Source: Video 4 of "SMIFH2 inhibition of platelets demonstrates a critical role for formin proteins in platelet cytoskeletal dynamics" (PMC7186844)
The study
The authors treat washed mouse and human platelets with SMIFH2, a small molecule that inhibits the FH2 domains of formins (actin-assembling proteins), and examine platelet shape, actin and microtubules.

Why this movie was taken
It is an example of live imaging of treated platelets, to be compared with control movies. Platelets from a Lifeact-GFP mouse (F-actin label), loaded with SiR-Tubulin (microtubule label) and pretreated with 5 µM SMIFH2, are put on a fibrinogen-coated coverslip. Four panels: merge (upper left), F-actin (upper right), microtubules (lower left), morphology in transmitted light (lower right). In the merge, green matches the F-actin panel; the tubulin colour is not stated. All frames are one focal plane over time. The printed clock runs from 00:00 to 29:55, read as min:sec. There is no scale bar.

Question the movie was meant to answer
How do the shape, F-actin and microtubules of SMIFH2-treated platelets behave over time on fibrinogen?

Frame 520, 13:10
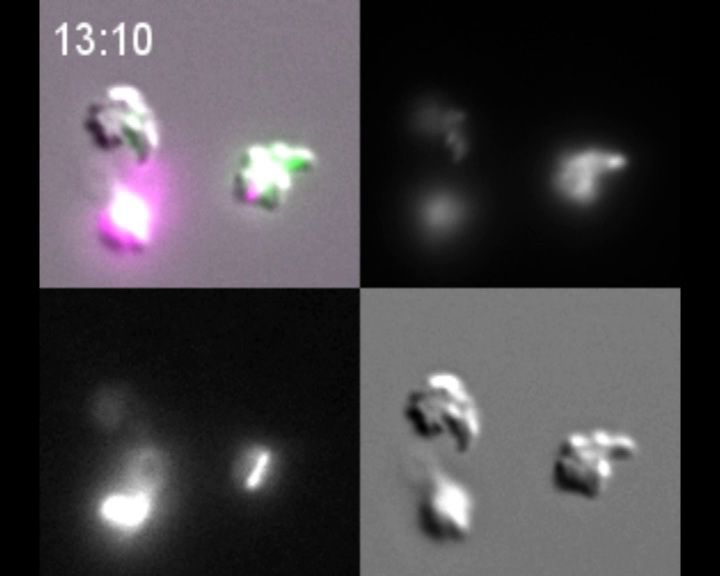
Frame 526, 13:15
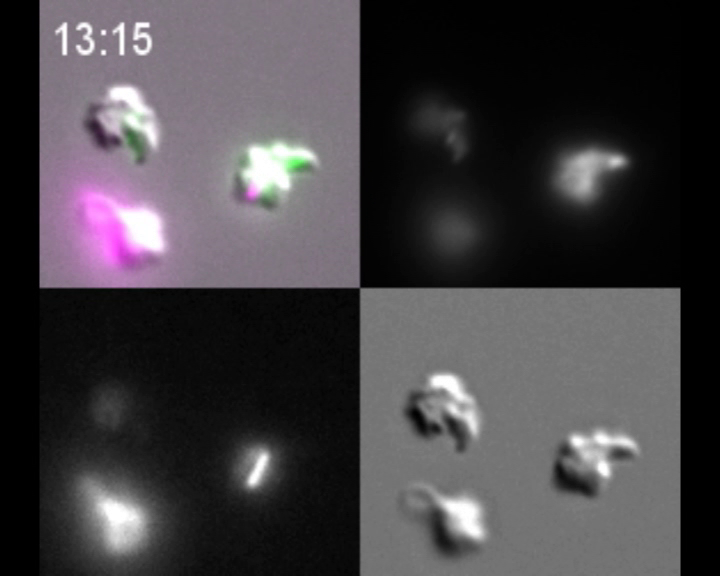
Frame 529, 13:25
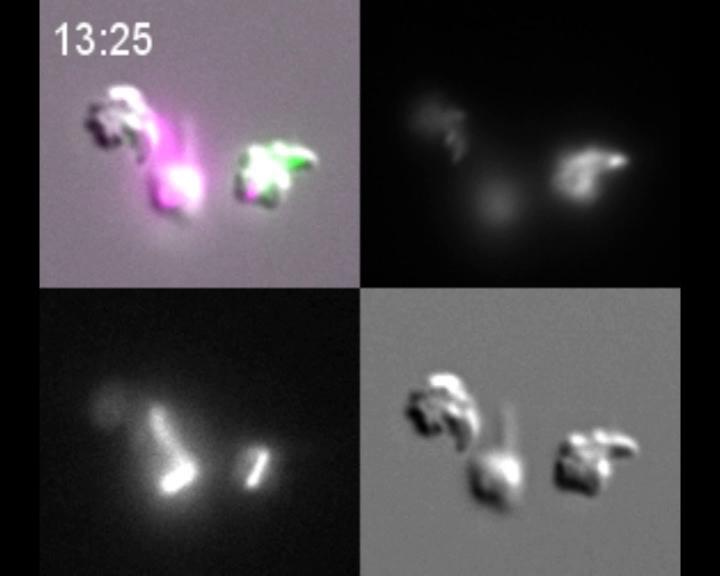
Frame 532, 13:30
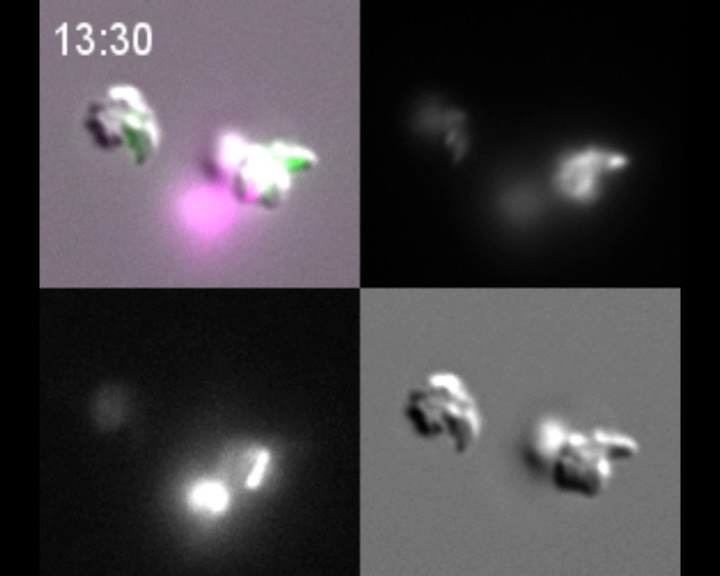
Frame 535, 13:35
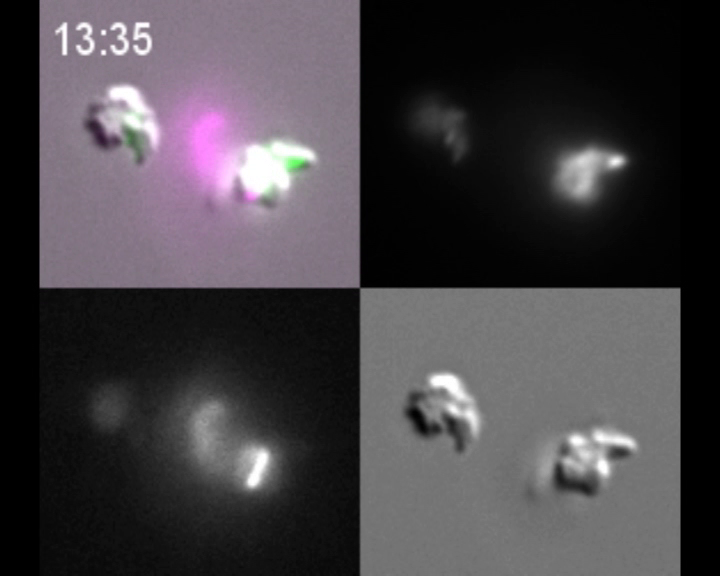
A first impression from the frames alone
A microtubule-rich, two-ended platelet resembling a barbell proplatelet drifts through. Frames: SiR-Tubulin shows a shaft joined to an angled bar (13:25), a sharp hook plus a hazy disc (13:40), an S-shaped bundle about twice as long as the second platelet's bar (13:50), and a loop continuous with a thick wedge (14:00). Transmitted light shows a pale loop on a narrow neck at 13:15 and 14:00. Established: barbell proplatelets have two ends joined by a microtubule bundle and can mature in the circulation. Inference: this is probably an unfinished division product in the washed platelets. Two adherent platelets or a distorted single ring remain possible. Notes from the paper's control movies mention elongated platelets too, so SMIFH2 need not have made it.

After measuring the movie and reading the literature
Drifting platelet carries a looped microtubule tail
One loose platelet drifting past the filmed ones has a rounded body joined to a thin, microtubule-packed tail ending in a loop; it resembles known left-over intermediates of platelet production, although one folded microtubule ring is not excluded.

Three tests that would settle this cannot be run on the file: a membrane label, 3D reconstruction, and following the platelet to see if it divides. My length test also came out neutral. What follows rests on one object.

A third platelet drifts through this SMIFH2 movie between 12:55 and about 14:10 without settling in view. Its tubulin forms a closed loop joined to a thick curved bar, clearest at 13:20 and about 14:05, frames the first reader did not cite. In five of five tested frames the tubulin is one piece at moderate thresholds; near saturation it splits in two of them. Transmitted light shows a thin pale ring on a neck, attached to a rounded body. Blur and duplicated frames do not explain this. The ends are very unequal, so this is a platelet with a looped tail rather than a balanced barbell.

Its tubulin signal is at least 2.5 to 4 times that of the two other platelets on arrival. Its Lifeact lies between theirs in two isolated frames, but reads higher in a third that may include its neighbour. This argues against two stuck platelets, with the caution that dye loading can vary.

The strongest rival is one marginal band bent into a figure-eight, which an adherent control platelet does in Video 1. The loop alone is longer than platelet 2's whole ring (82-85 against 57-64 px). But SMIFH2-treated platelets are small, and a control-sized ring of about 11 µm would be long enough on a rough scale. I therefore raise this rival to about 30%.

Does it repeat? The loop is in none of three other movies. Video 3 has a platelet with a tubulin-containing tail from its first sharp frame. About 15 loose control passages over 109 time points show none that I could recognise. Tails in two of four treated platelets cannot establish a drug effect, and a fixed control platelet also has a tailed tubulin outline.

The paper does not discuss the object in the passages read. Figure 3B shows the Video 3 tail under its filopodia arrow. Nearest in print, live washed mouse samples contain dumbbell, comma and thread-with-bulge tubulin forms; barbell preplatelets are rare in normal mouse blood, and loops at proplatelet ends are established.

My reading, about 55%: a left-over intermediate of platelet production. Seen: a looped, tubulin-rich form with a membrane outline. Untested: origin, cause and fate. It is one live example of a known kind.

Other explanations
1. One marginal band pulled into a figure-eight or hairpin: about 30%.
For: an adherent control platelet does this in Video 1 (1 event). My length test also does not rule it out: on a rough scale from Fig 3B (about 21 px/µm), a figure-eight contour of 186-228 px is about 9-11 µm, and a control mouse platelet of about 10 µm² (Fig 1C at time 0) has a perimeter of about 11 µm. The mean control ring in Fig 5D, 2.07 µm wide, is 6.5 µm round.
Against: platelet 2's ring measures only 57-64 px by ridge radius in the better frames, less than the object's loop alone (82-85 px, same method), so the object is not a folded ring of platelet 2's size. Tubulin is at least 2.5 times brighter and the object is not attached. A folded preplatelet ring would blur into the best explanation.

2. Two adherent platelets, or platelet plus fragment: about 10%.
For: unequal ends; splits at high threshold; Lifeact 585k at 547.
Against: Lifeact 250-266k in 519 and 527; thin loop end; tubulin across the neck.

3. SMIFH2 made the tail: about 5%.
For: tails seen in 2 of 4 treated platelets (Video 4: 1 of 3; Video 3: 1 of 1) and none recognised among about 15 loose control passages.
Against: small, unmatched counts, present on arrival, and a tailed tubulin outline in untreated Fig S1C.

4. Motion or focus artefact: under 2%.

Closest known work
PMC3667798 (passages read), nearest: live tubulin-labelled washed mouse platelets under flow on VWF; dumbbell, bean, comma and thread-with-bulge proplatelets, few in wild type, more in Vwf-/-. It also cites dumbbell forms from human platelets ex vivo. Same: sample type and continuous thread-plus-bulge tubulin. Different: shear, paclitaxel probe, no SMIFH2. Left as new: only one live example of a free platelet with an open terminal loop; I could not see that paper's images.

PMC7614665 (passages read): preplatelets as shafts, barbells or giants, rare on control mouse smears, easily found in Crlf3-/-. Fixed material, other genotype.

PMC11285727 (review, passages read): looped coils at proplatelet ends; barbells form by twisting and split in two.

PMC8635707 (passages read): mDia1 loss and mDia1/Fhod1 double loss reduce proplatelet formation; nothing found on looped platelets.

PMC5860797 (abstract only): activated marginal bands coil in 3D, the basis of rival 1.

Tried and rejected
Blur or duplicated-frame artefact: rejected. Symmetric barbell: rejected as wording. My first estimate of platelet 2's ring (95-125 px, from outer axes) was too large; a ridge-radius measurement, which also found the object's loop, gives 57-64 px in the better frames, while frames with several rays at the centre limit read 52-57 px. Length as a test against any single ring: withdrawn, since a control-sized ring could fit on the rough scale. Tubulin totals in 529-545 not used, because the region merges with platelet 2. Frame 525 loop contrast discarded, box caught the body. Drug effect: not testable with 4 treated platelets.

